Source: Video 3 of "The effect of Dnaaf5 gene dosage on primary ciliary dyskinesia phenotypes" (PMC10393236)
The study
DNAAF5 is a cytoplasmic protein involved in assembling the dynein motors of motile cilia; variants in its gene are found in patients with primary ciliary dyskinesia. The authors used CRISPR-Cas9 to make mice carrying a patient missense variant (C498F, called MIS) or a null allele, and compared cilia in several tissues across allele combinations.

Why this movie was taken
It is one of a set showing cilia of primary mouse tracheal cells from different genotypes; this one is from a MIS/MIS animal (two missense copies). Single panel, live, unlabelled, greyscale transmitted light; no fluorescent marker. The paper's method for such recordings is an inverted microscope with phase contrast or Hoffman modulation contrast optics, a high-speed camera and a 37°C chamber. There are 255 frames of 640 by 480 pixels; frame interval, duration and scale are not given, and no clock or scale bar is printed. The paper does not identify the individual structures in view.

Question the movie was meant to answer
What, if any, movement do the cilia on these cells show, and how does it compare between places in the field?

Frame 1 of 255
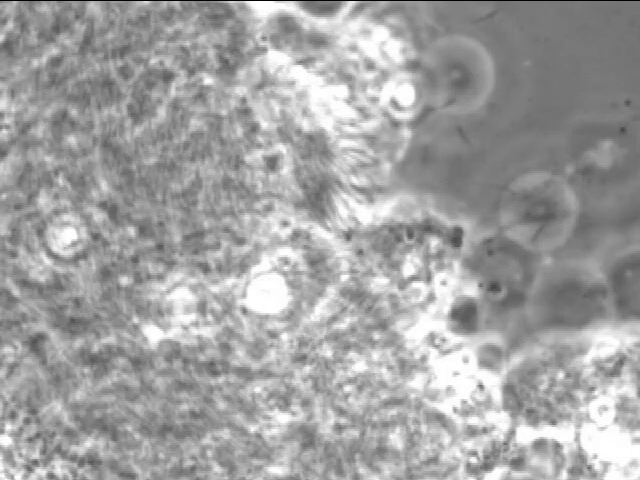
This is a sheet of mouse tracheal epithelium whose multiciliated cells each normally carry a couple of hundred motile cilia, which bend when dynein arms slide neighbouring microtubule doublets past one another. In a healthy airway, coordinated strokes sweep mucus along. Those dyneins are pre-assembled in the cytoplasm with the help of factors such as DNAAF5, so a faulty factor can leave cilia that are built but short of motors. Both Dnaaf5 copies here carry the missense variant, and the movie asks how much beating the remaining function supports, and whether it is equal everywhere.

The cells have grown cilia-like processes: a tuft of fine, roughly parallel filaments fans out near the sheet's free edge. The finely streaked texture across the sheet may be more cilia seen from above, or only cell contents and surface relief. The tuft's shared alignment could be a resting posture or one instant of a stroke; a single frame cannot say which. Along the margin, rounded, pale bodies border the open fluid, probably blebs or shed, swollen cells, suggesting some damage at the edge. A few thin dark rods in the fluid could be detached cilia or bacteria, and any drift of theirs would not by itself prove ciliary beating.

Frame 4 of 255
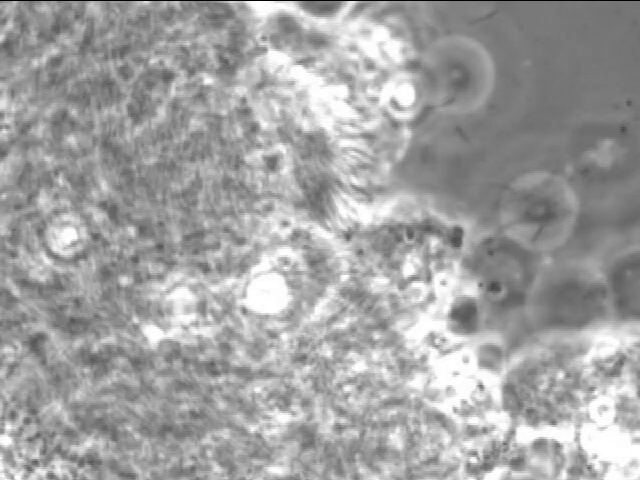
The cilia of the tuft are already moving. Within three frame steps, filaments in the middle of the tuft leave their starting position and begin to swing sideways along the margin, while the fan as a whole keeps its tilt. The change inside the tuft grows with every frame and is about six times that in the streaked sheet behind it, which holds its pattern, so a shift of the whole field cannot explain it. The tuft therefore stands out at once as the active place.

A sideways swing of neighbouring filaments together is what dynein-driven sliding would produce, so these MIS/MIS axonemes may keep some working arms. Three steps show only part of one movement, though, and a thermal sway or a passing push of fluid could start the same way. The specks and short rods in the fluid shift only slightly, which fits Brownian jostling and shows no sweeping current.

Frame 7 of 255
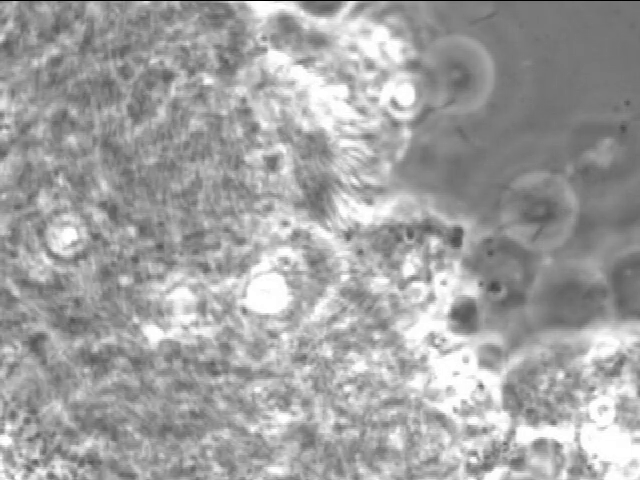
The cilia in the middle of the tuft complete a swing to the opposite side by about frame 7. They travel sideways by roughly a third of their visible length, while the bases and the overall fan stay put. Bending that is largest toward the tips and absent at the bases is what an anchored axoneme does when its doublets slide, so this looks like half a stroke. The streaked sheet away from the edge stays still, so active and inactive areas can now be told apart.

The fluid does not share the movement. At the scale of a cilium viscosity dominates, so fluid moves only while something pushes it. The short rod just off the tuft stays nearly in place, turning a little, and the more distant specks shift slightly without a shared direction. The MIS/MIS cilia here can evidently move, but a swing of this size has not carried the fluid at the distance of the rod. Whether it is driven or passive depends on whether it reverses and repeats.

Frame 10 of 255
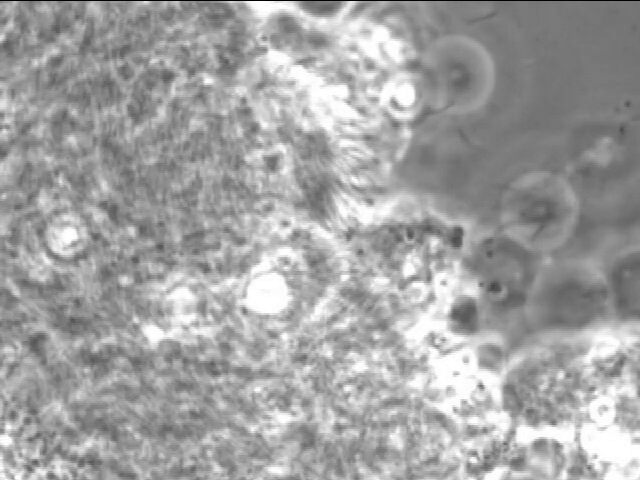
The central cilia swing back, and by frame 10 they lie close to where they started, so one whole cycle has taken about ten frames. A reversal rules out simple drift and makes a ciliary beat likely, although elastic recoil of a passively pushed filament would also bring it back. The rearranged streaks toward the tuft's tips are this return movement. The streaked sheet behind does not take part.

In a normal airway cilium, dyneins on opposite sides of the axoneme take turns to slide the doublets, giving a bend one way and then the other. A complete to-and-fro here suggests that the remaining motors of the MIS/MIS cilia can still switch sides. The rod beside the tuft shifts only a little, and the cells or blebs along the margin stay put, so no directed flow has appeared. Any beating retained here is therefore not visibly propulsive so far.

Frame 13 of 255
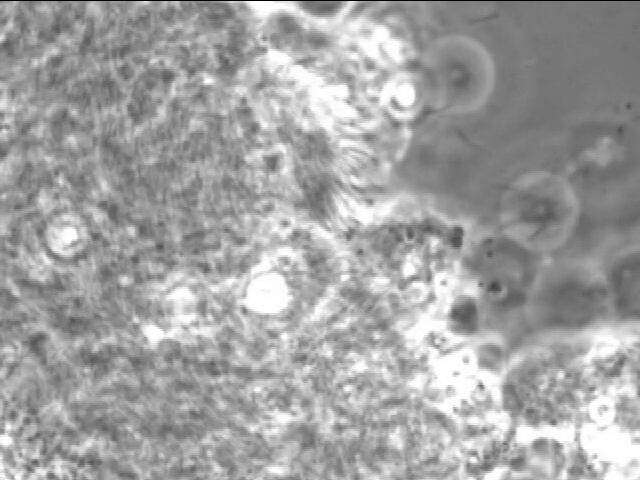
The cilia appear to begin a second cycle. The central filaments rest briefly on their starting side and leave it again by about frame 13, while filaments toward the tuft's other end also change position, not exactly in step. The tuft again changes several times more than the streaked sheet, which stays still. A movement that reverses and starts again fits beating better than a single thermal sway, and the small differences in timing suggest that groups of cilia are only loosely coordinated.

In the fluid, the rod beside the tuft looks longer and slightly turned, probably because it is tilting into the focal plane. Two specks farther out shift by small amounts in different directions. Turning in place and unshared motion suit Brownian jostling better than a current driven by cilia. The MIS/MIS tuft thus shows movement without evident pumping. That would be expected if some dynein arms work but the stroke is too small or too poorly coordinated to move much fluid, although this movie cannot show the arms themselves.

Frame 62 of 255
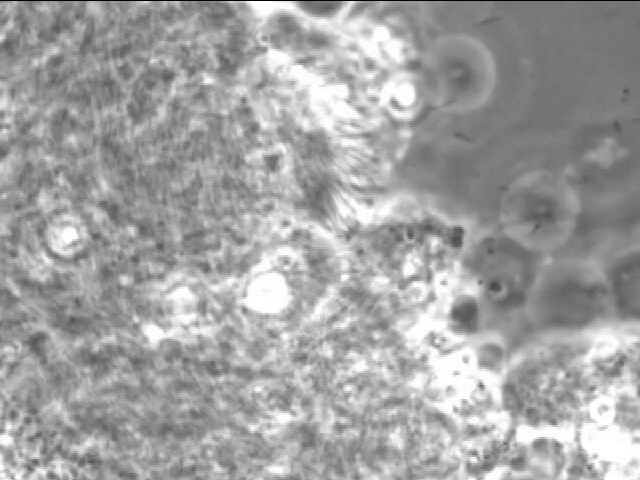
The cilia keep beating through this longer stretch. The central filaments of the tuft swing across and back every ten to thirteen frames, about four times, always about the same mean fan. Filaments at both ends of the tuft move too, with less obvious swings. This regularity identifies the motion as a ciliary beat, because thermal sway has no fixed period. At a second place, farther along the margin beyond the upper end of the tuft, a tiny structure flips sideways about three times, more slowly than the tuft. It is probably one cilium or a small group. The streaked sheet stays unchanged.

The fluid would accumulate displacement from one-way pumping, yet the rod beside the tuft has turned to a shallower angle and moved less than its own length. Particles farther out have shifted by small, differing amounts, which looks Brownian. The MIS/MIS cilia here therefore spend ATP on a stroke that moves little fluid on balance. A missense protein may assemble enough dynein for that, while cells whose cilia are still could lack motors or be damaged.

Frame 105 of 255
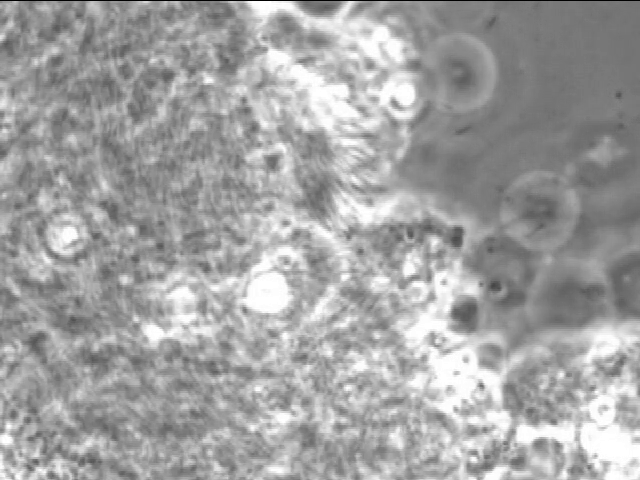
The tuft goes on beating at about eleven frames per cycle, some four cycles in this interval, and the rhythm now shows at both ends as well as in the middle. Toward the end, from about frame 90, the upper filaments swing visibly wider and the tuft's lower border follows a steadier rhythm. More cilia may have joined in or enlarged their strokes, or a slight focus change may have made them easier to see. The second, smaller site along the margin flips about twice, at a slower pace. Two rhythms side by side argue against shaking of the whole preparation. The streaked sheet stays still.

The rod beside the tuft has swung through roughly 40 degrees, gradually and in one direction, with its centre moving less than a third of its length. It does not rock in time with the cilia. The other rods and specks turn or shift in no shared direction. Strokes in this MIS/MIS tuft thus appear too small, too symmetrical or too far from the rod to drive it, and thermal motion accounts for its turning.

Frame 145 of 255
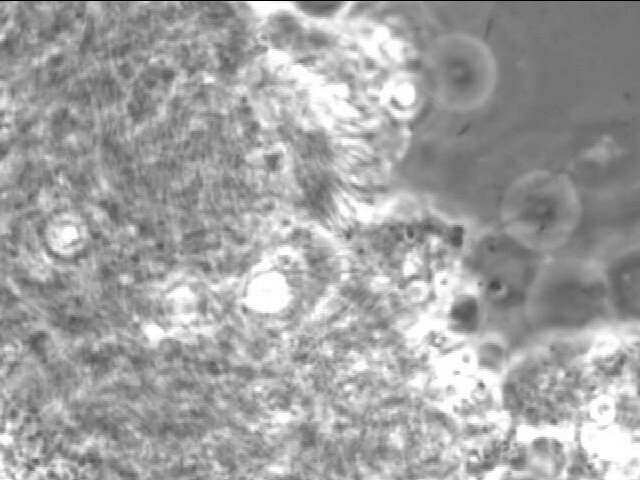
The tuft still beats, but its parts behave differently. In the middle, the swing weakens and loses regularity between about frames 100 and 125 and then recovers, while the lower filaments keep close to eleven to thirteen frames per cycle. If one source shook the whole tuft, its parts should fade together, so groups of cilia probably run on their own motors with loose coupling. The second site along the margin continues its slower flips, and the streaked sheet is unchanged.

The fluid still shows no sign of pumping. The rod beside the tuft steepened a little, flattened, and then swung steeply within about six frames, while its centre stayed nearly fixed. Such irregular reversals do not match the tuft's rhythm and are what rotational Brownian motion produces. Farther out, another rod has steepened and lengthened, probably tilting into focus, and a speck has shifted slightly away from the sheet. The MIS/MIS cilia here therefore beat without detectable transport. The blebs and cells along the margin barely change, so no progressive damage is visible.

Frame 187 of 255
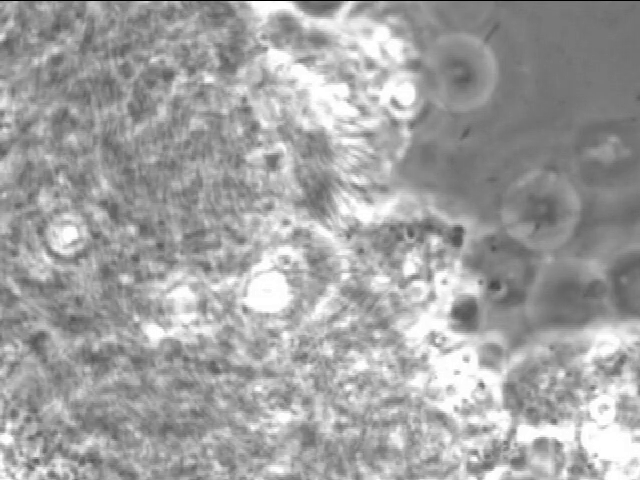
The tuft's cilia beat steadily, close to four cycles in this interval, with the upper and lower filaments now reaching their turning points within a frame or so of each other for three cycles. Hydrodynamic coupling can pull neighbouring cilia into step, but such a brief match could also be chance between similar frequencies. The second site along the margin keeps its slower pace, about eighteen frames per flip. The streaked sheet stays still, so activity is clearly confined to part of the field.

Loose particles have reoriented without a shared direction. The rod beside the tuft is steeper but displaced by less than its length, the rod farther out has tilted the other way, and another short, faint rod has appeared between the tuft and a rounded body, probably by diffusing into focus. In excised mouse trachea, ciliary flow carries particles at about 40 micrometres per second [PMC2654158], and nothing here streams past the tuft. The nearest rod's nearly fixed centre could mean it is loosely tethered by mucus, making it a weaker flow sensor, but the scattered motion of the others still argues against effective pumping by these MIS/MIS cilia.

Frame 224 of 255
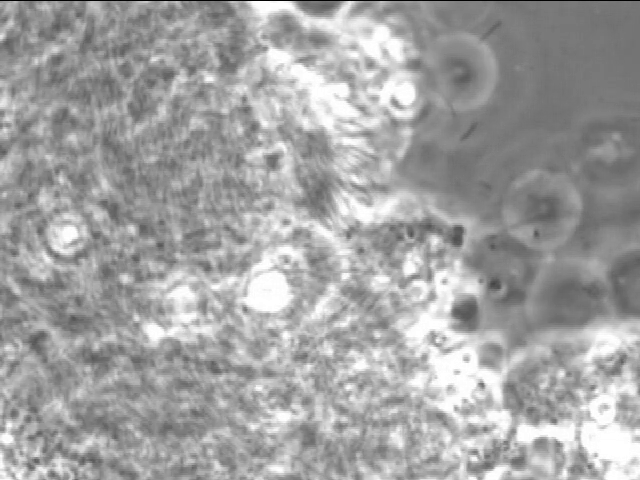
The tuft goes on beating at about eleven to twelve frames per cycle, with swings as wide as any so far at both its upper and lower ends, around an unchanged mean fan. A constant fan is therefore only the average position of moving cilia. The second site flips about twice, and the streaked sheet keeps its pattern. Rhythmic bending needs ATP and at least some dynein, so these cells still have energy and these axonemes are not empty of motors. In patients with a DNAAF5 (HEATR2) splice mutation, inner and outer arms are both absent [PMC4168999]; this missense variant seems to leave more function, at least in this tuft.

The fluid again shows scattered reorientation. The rod beside the tuft lengthens and shifts slightly, while one over a rounded body shortens to a dot, probably turning end-on. The faint rod between them moves slightly and fades, and a thin filament appears nearer the sheet. Such mixed tilting suits Brownian motion, not a shared current, and the rounded bodies barely move. The beat is therefore real but shows no detectable net pumping.

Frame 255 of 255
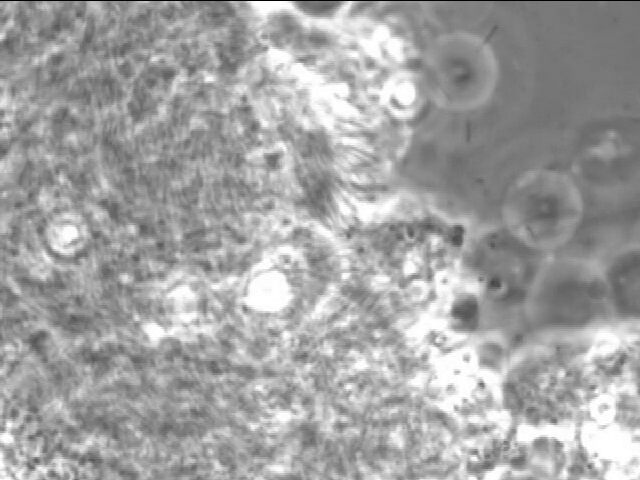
The tuft is still beating as the recording ends, two to three more cycles around the same fan, and it shows no sign of tiring. The second site along the margin makes one more flip and then stays quiet to the end. The streaked sheet remains still, so activity does differ between places: one tuft with a sustained rhythm, one tiny slower site, and no beat detected elsewhere.

The fluid moves only by tumbling. The rod beside the tuft swings upright about a nearly fixed centre, so it could still be tethered. The dot over the rounded body lengthens back into a short rod, which supports my reading that it had turned end-on. The faint rod between them contracts to a dark dot, then blurs and elongates again. Such easy tumbling suggests thin fluid here, so a thick mucus load is an unlikely reason for the weak transport.

The simplest explanation is that two missense copies of DNAAF5 leave enough working dynein arms for some cilia to beat, but too few cilia, or too weak a stroke, to drive flow. Damage at the blebbed margin could also contribute.

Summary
The MIS/MIS cilia beat in one place and are not seen to beat in most others. The tuft at the free edge swings rhythmically from the first frames to the last, about eleven to twelve frames per cycle and roughly twenty cycles in 255 frames. Its central cilia move sideways by about a third of their visible length around a nearly fixed fan; other parts often move less. A tiny structure farther along the margin, probably one cilium or a small group, flips about thirteen times, every eighteen frames or so. The streaked sheet shows no beat, and the whole field drifts by under one pixel, so vibration does not explain the movement. Loose particles turn and wander with no mean drift. Dyneins need DNAAF5-assisted assembly, so two missense copies apparently leave enough function for some cilia to bend, but not for detectable flow. ATP loss and dynein-free axonemes do not fit this tuft.

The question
The movie answers it: movement is present but patchy, which agrees with the authors' caption of partial immotility. In the wild-type movie of the same set, cilia beat along nearly the whole visible ciliated edge, at 27–43 cycles in 255 frames, and particles stream past. In the other MIS/MIS movie, the same measurement finds no comparable beating patch. If the frame rates match, which is not stated, this tuft beats more slowly than wild type. Beat frequency in hertz cannot be given. The still sheet is weak evidence about genotype, because the wild-type sheet away from its edge shows no beat either, and its streaks may not be cilia in focus.

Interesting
First, rhythm without evident transport: the rod beside the tuft turns about a nearly fixed centre and does not rock in time with the beat. Few active cilia, or small, nearly symmetrical strokes, would move little fluid on balance. I am moderately sure, since the rod may be tethered. Added beads and traced single-cilium waveforms would test it.

Second, the two sites keep different rhythms, and the tuft's middle weakened around frames 100–125 while its lower part kept time. Separate groups of cilia are therefore probably self-driven, not passively shaken by one source. I am fairly sure. Staining outer and inner dynein arms in the same cells would show whether motor content predicts which cilia beat.

Third, the upper filaments and the lower border of the tuft swing more clearly after about frame 90, although the central cilia beat from the start. Correcting the slight drift does not remove this, so cilia may have been recruited or have gained amplitude, but a small focus change remains possible. My confidence is low; a longer recording with stable focus would decide. The beating beside blebs also shows that these cells retain ATP despite apparent damage.

